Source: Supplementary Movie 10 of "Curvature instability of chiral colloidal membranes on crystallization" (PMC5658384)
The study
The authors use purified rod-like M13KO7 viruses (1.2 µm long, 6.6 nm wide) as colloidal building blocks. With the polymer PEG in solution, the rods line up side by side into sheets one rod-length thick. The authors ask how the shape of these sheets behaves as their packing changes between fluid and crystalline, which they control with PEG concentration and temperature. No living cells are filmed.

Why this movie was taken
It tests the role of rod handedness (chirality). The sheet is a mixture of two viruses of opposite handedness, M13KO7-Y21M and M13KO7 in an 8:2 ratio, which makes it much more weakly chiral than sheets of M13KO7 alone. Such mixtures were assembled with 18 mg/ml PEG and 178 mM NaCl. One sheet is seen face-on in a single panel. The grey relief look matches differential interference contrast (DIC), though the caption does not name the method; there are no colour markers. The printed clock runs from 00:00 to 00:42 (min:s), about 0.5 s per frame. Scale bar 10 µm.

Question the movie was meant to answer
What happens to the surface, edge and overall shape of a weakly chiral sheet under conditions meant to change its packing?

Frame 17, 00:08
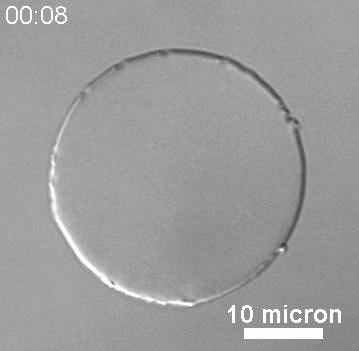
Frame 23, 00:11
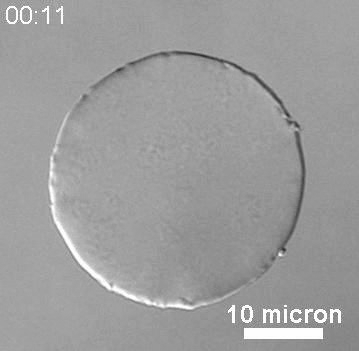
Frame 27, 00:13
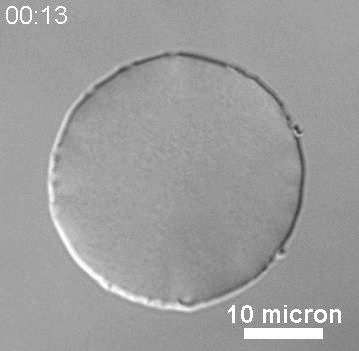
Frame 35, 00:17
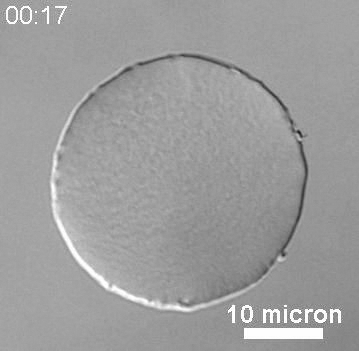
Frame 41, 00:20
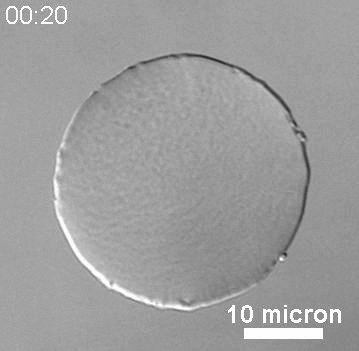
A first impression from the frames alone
Crystalline texture appears at several separated places and fills the sheet in under ten seconds without lifting it out of plane. Seen: the face is even until a faint grain appears near 00:08. Separate grainy patches with smooth layer between them follow at 00:10-00:11, and relief is nearly everywhere by 00:17. Inference: several crystal nuclei arise almost together in one monolayer, so the final layer could be polycrystalline. This offers a second possible reason for flatness besides weak chirality: strain can be shared among grain boundaries, whereas a single growing nucleus concentrates it. The movie does not separate nucleus number from chirality.

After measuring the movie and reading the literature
Many crystal seeds in a flat virus sheet
One sheet of weakly twisted virus rods freezes from several separate spots within seconds and shows no folds; the source paper already reports such sheets, and shows that chiral sheets with several seeds get rougher, not flatter.

The sheet is a single layer of upright virus rods. Freezing locks the rods in place, and in strongly chiral sheets it raises ridges and bends the layer. Did this weakly chiral sheet freeze from many places at once, and could that be why it stayed flat?

What cannot be tested comes first. No weakly chiral sheet with one nucleus is shown, no pair is matched for number and spacing of nuclei, and this DIC movie gives neither height nor lattice orientation.

The several starting points are real in this one sheet. None pass threshold through frame 17, two at frame 18, nine at frame 22 and eleven at frame 24. With a 25% stricter threshold, held-out fluid frames give no false patches in 9 of 9 settings, and frame 24 gives 7-13; without that margin a few false ones appear. Five of seven patches followed passed in at least three frames. The detector finds one patch in the one-nucleus chiral Movie 4. A single front would need about 9 µm/s, roughly ten times the authors' speed in chiral sheets.

Some measurements weaken the first reader's wording. Gaps between patches are near fluid level only until about frame 22, then their texture rises as well, so a partly sheet-wide change remains possible. Focus worsens near frames 30-31 and recovers by 35, so filling is placed only between about 12 and 17 s. Rim shading changes lastingly, so the movie alone does not prove flatness.

The proposed cause of flatness is opposed by the paper. Three of three multi-nucleus chiral movies trap walls and deform. Fig. 4e,f show rough area jumping from one to two nuclei and peaks growing more numerous up to seven. At seven or more nuclei the nearly achiral sheet of Fig. 4d is flat, and the text says its domains and walls stay unbuckled. Against this, the roughness plot is normalised for each sheet, one-nucleus chiral sheets bend strongly as a whole, and the mixture also has stiffer rods and different PEG and salt. So weak chirality is the best-supported cause, not an isolated one.

The nearest known work is the source paper itself; only a patch map and count are added. Verdict: a sound observation of an event already reported, with an alternative cause that the paper's data mostly argue against.

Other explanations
1. One continuous front seen unevenly: about 0.03. Against: first patch (frame 18) to patch at (-9.6, 9.2) µm (frame 22) is about 18 µm in about 2 s, some 9 µm/s, versus about 0.8-1.1 µm/s in chiral sheets (Supplementary Fig. 1). For: growth speed at these conditions was not measured.
2. Sheet-wide, nearly uniform change with patches as its strongest spots: about 0.07. For: energy between patches also rises, 1.41 to 1.82 over frames 22-25. Against: at frames 18-21 only 2-3 spots pass while gaps stay near fluid level.
3. Focus artefact: under 0.04 for onset, likely for part of the later growth and for the filling time.
4. Many nuclei keep the sheet flat: about 0.05 as main cause. Against: Fig. 4a-f and 3 of 3 multi-nucleus chiral movies deform. For: no weakly chiral one-nucleus sheet; absolute height at 7 chiral nuclei not given.
5. Stiffer rods or different PEG/salt as contributor: about 0.15. For: Methods. No direct test.

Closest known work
PMC5658384 (source paper, opened) is the nearest: same event, same multi-nucleus flat sheet, same comparison by nucleus number. Left as new: only a patch map and count for Movie 10.
PMC4927585 (review of filamentous phages, opened by keyword passages): same rods, membranes and Y21M handedness and stiffness; the passages read describe no membrane freezing.
PMC8076313 (depletion nucleation of polycrystalline colloidal crystals on a wall; title and opening only, a check, not opened): depletion-controlled nucleation and grain size; spheres on a solid wall, so no folding.

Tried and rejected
First detector found nothing because rim signal leaked into the fluid baseline; rerun with the rim masked, positive control on Movie 4, held-out fluid frames and varied settings. An exact nucleus count was dropped for a range. Display gain 2 saturated the face. Patch area was not used as growth speed: smoothing and focus bias it. Rim shading not pursued: no polarisation or height data.

